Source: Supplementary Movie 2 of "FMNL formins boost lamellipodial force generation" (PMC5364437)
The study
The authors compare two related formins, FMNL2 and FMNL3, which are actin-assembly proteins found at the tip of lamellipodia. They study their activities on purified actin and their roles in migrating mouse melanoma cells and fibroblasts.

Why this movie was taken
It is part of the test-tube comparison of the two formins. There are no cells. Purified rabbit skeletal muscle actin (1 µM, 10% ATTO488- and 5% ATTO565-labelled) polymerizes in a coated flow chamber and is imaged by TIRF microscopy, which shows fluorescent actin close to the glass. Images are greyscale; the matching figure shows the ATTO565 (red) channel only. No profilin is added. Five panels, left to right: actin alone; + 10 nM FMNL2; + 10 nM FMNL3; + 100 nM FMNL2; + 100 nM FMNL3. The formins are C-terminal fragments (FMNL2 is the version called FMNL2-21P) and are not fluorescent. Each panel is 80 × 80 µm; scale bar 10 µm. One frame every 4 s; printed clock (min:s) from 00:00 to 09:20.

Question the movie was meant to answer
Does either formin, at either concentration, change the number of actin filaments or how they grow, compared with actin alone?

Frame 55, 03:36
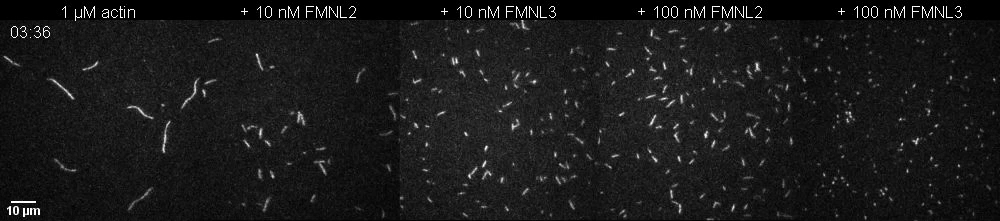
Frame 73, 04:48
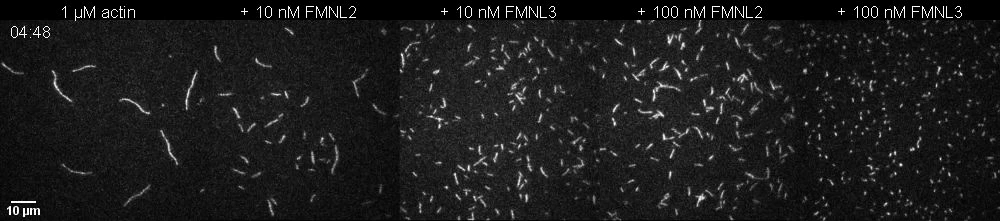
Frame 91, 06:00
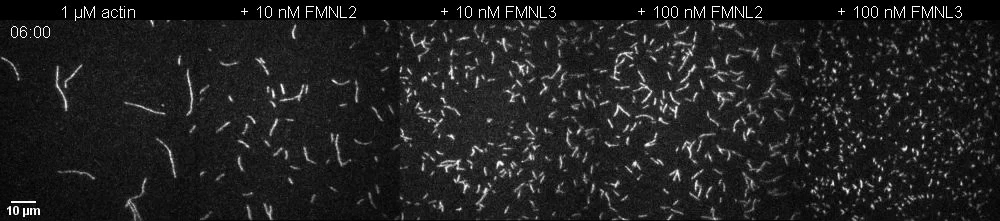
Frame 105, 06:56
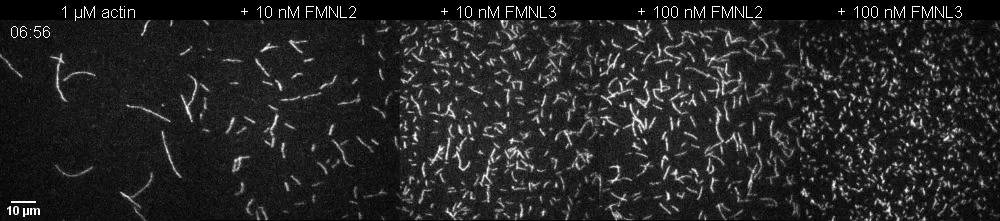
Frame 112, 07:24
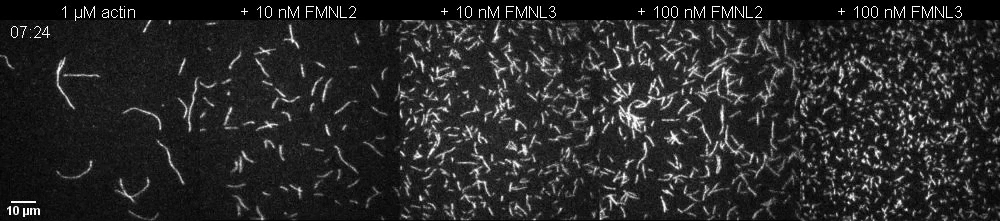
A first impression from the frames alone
The rods seem to lengthen together as one cohort, so the steady rise in count may be delayed landing of early-born filaments and not continuous nucleation. Seen: around 03:36-04:48 nearly all filaments are specks near the resolution limit. By 09:00-09:20 most are rods of about 1-2 µm, and isolated specks are a clear minority although the count has risen several-fold. Inference: if nucleation continued at a constant or rising rate, newborn specks should remain a large part of the population. A narrow size range that shifts upward fits an early nucleation burst in solution, slow growth, and capture at the surface once filaments are long enough to stay in the imaged layer. Known: very short filaments diffuse fast and bind a surface weakly. This would weaken the notes' reading that each count increase is fresh nucleation, while keeping the conclusion that FMNL3 makes many filaments with slow ends.

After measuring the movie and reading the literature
Actin rods: no tight cohort, late landing possible
With 100 nM of the formin FMNL3, late actin filaments vary too much in length to be one tight group born together, but in two neighbouring chambers very short filaments are scarcer than simple continuous birth predicts, so some may become visible only after growing for a while.

The first reader proposed that FMNL3 filaments are one early-born cohort and that the rising count is late landing. The decisive test, counting all filaments in stopped samples, cannot be run on a movie. Length distributions can be tested, for one field per condition.

At 100 nM FMNL3, specks do give way to rods: the share below 4 px falls from 47% to 21%. But the 10th percentile stays at the resolution limit while the upper tail stretches, and the number of small objects rises to 129 before falling to 71. Merging matters, so I measured synthetic filaments at matched density with the same code; it recovered the true family in 4 of 4 controls. An exponential beats a narrow cohort in 10 of 10 frames from 103 on, once by almost nothing. Earlier, narrow wins in 2 of 2. Among five shapes the exponential is best in only 3 of 6 late frames; broad peaked or truncated shapes take the rest. So the late population is broad, but not shown to reach down to zero length.

The weaker chambers go partly the reader's way. At 10 nM FMNL3 a peaked, moderately broad distribution is best in 5 of 7 fits, the narrow one in 0 of 7, and narrow beats exponential in 4 of 7. At 100 nM FMNL2 the exponential is best in 0 of 3 and narrow in 1 of 3. The peak moves up, from about 5 to 11 px at 10 nM FMNL3 between frames 55 and 139. That lies between constant nucleation (4.7 px) and a pure cohort (9.3 px) at the published rate, so it does not decide. Short filaments are therefore scarcer than simple visible-at-birth nucleation predicts, as delayed visibility would give. Total length also grows faster than published rates in two panels, though undercounting can explain that, and late appearances in the sparse panel are short in only 3 of 15, with contact separations contaminating the list.

I infer continuing nucleation over minutes, supported by the broad late lengths and by lagging, accelerating bulk curves, with delayed visibility as an open addition, plausible for mobile short filaments in methylcellulose. A single tight burst is unlikely. Landing and its cause were not seen. The source reports one 3-min count and shorter filaments; in the parts I read it gives no length distribution over time, and it would keep its conclusion that FMNL3 makes many filaments.

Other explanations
(1) One early tight burst, then landing (first reader, strict form): narrow best in 0 of 10 late frames at 100 nM FMNL3 and 0 of 7 fits at 10 nM FMNL3; but 1 of 3 at 100 nM FMNL2, and frames 55-97 undecided. About 8%. A looser burst with CV about 0.5 is not excluded; about 10%.
(2) Continuous nucleation with delayed visibility (landing or shallow optical layer). For: scarce short filaments at 10 nM FMNL3 and 100 nM FMNL2 while fitted number keeps rising (about 207, 332, 452, 595 at frames 73, 97, 127, 139). Total length per counted filament rises faster than published rates, about 8 v 5.5 and 7.8 v 4.1 subunits/s late, without excess in actin alone, though overlap undercounting inflates this. At 100 nM FMNL3 the truncated model was best in 1 of 6, tied at frame 139 and lost at 121 and 131. About 40%.
(3) Continuous nucleation, all visible at birth: about 40%. Good at 100 nM FMNL3, poor at 10 nM FMNL3.
(4) Optical change: intensity per pixel length rose 139 to 232 in the 10 nM FMNL2 panel; part of brightening is not growth.
(5) Merging makes specks look scarce: an exponential simulation at frame 141 density shows 0.22 below 4 px, movie 0.23.
(6) Saturation or repeats: at most 0.45% near-white pixels in frames checked, no identical frames.

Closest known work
PMC5364437 (opened, the source): same assay and movie; reports single-time counts and shorter filaments, not the length distribution over time. PMC5610305 (opened, passages): states nucleation-elongation with nucleation rate-limiting as the actin scheme; other actin, bulk kinetics, no TIRF landing test in what I read. PMC10216264 (opened, keyword passages returned only references; abstract): TIRF and pyrene under crowding. PMC4432619 (not opened). Searches showed no paper making the landing claim for FMNL3. Left as new: only the time-resolved length shapes in this movie.

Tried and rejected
Tracking at 100 nM FMNL3: successive-frame correlation only 0.14-0.19. First-appearance length at 10 nM FMNL2 went against birth-as-speck: appearances isolated by the tracker were 6 px or shorter in 11 of 17 up to frame 40 but 3 of 15 after frame 105, median 5.1 to 11.5 px. Of 8 long ones viewed, most looked by eye like filaments parting after contact; the rest were not checked. Short isolated objects were also seen late in strips around frames 94, 107, 115, 123. Median tracked growth there, 5.7 subunits/s, matches the published value but single tracks scatter widely. Mass balance: excess growth seen but inconclusive, since 72 simulated filaments measured as 57.5. Repeat fits differ by up to several hundredths at 10 nM, so small score gaps mean little. Checks printed nothing; redone in a check. Not run: stopped-reaction counts, a stored-focus check, replicate fields.

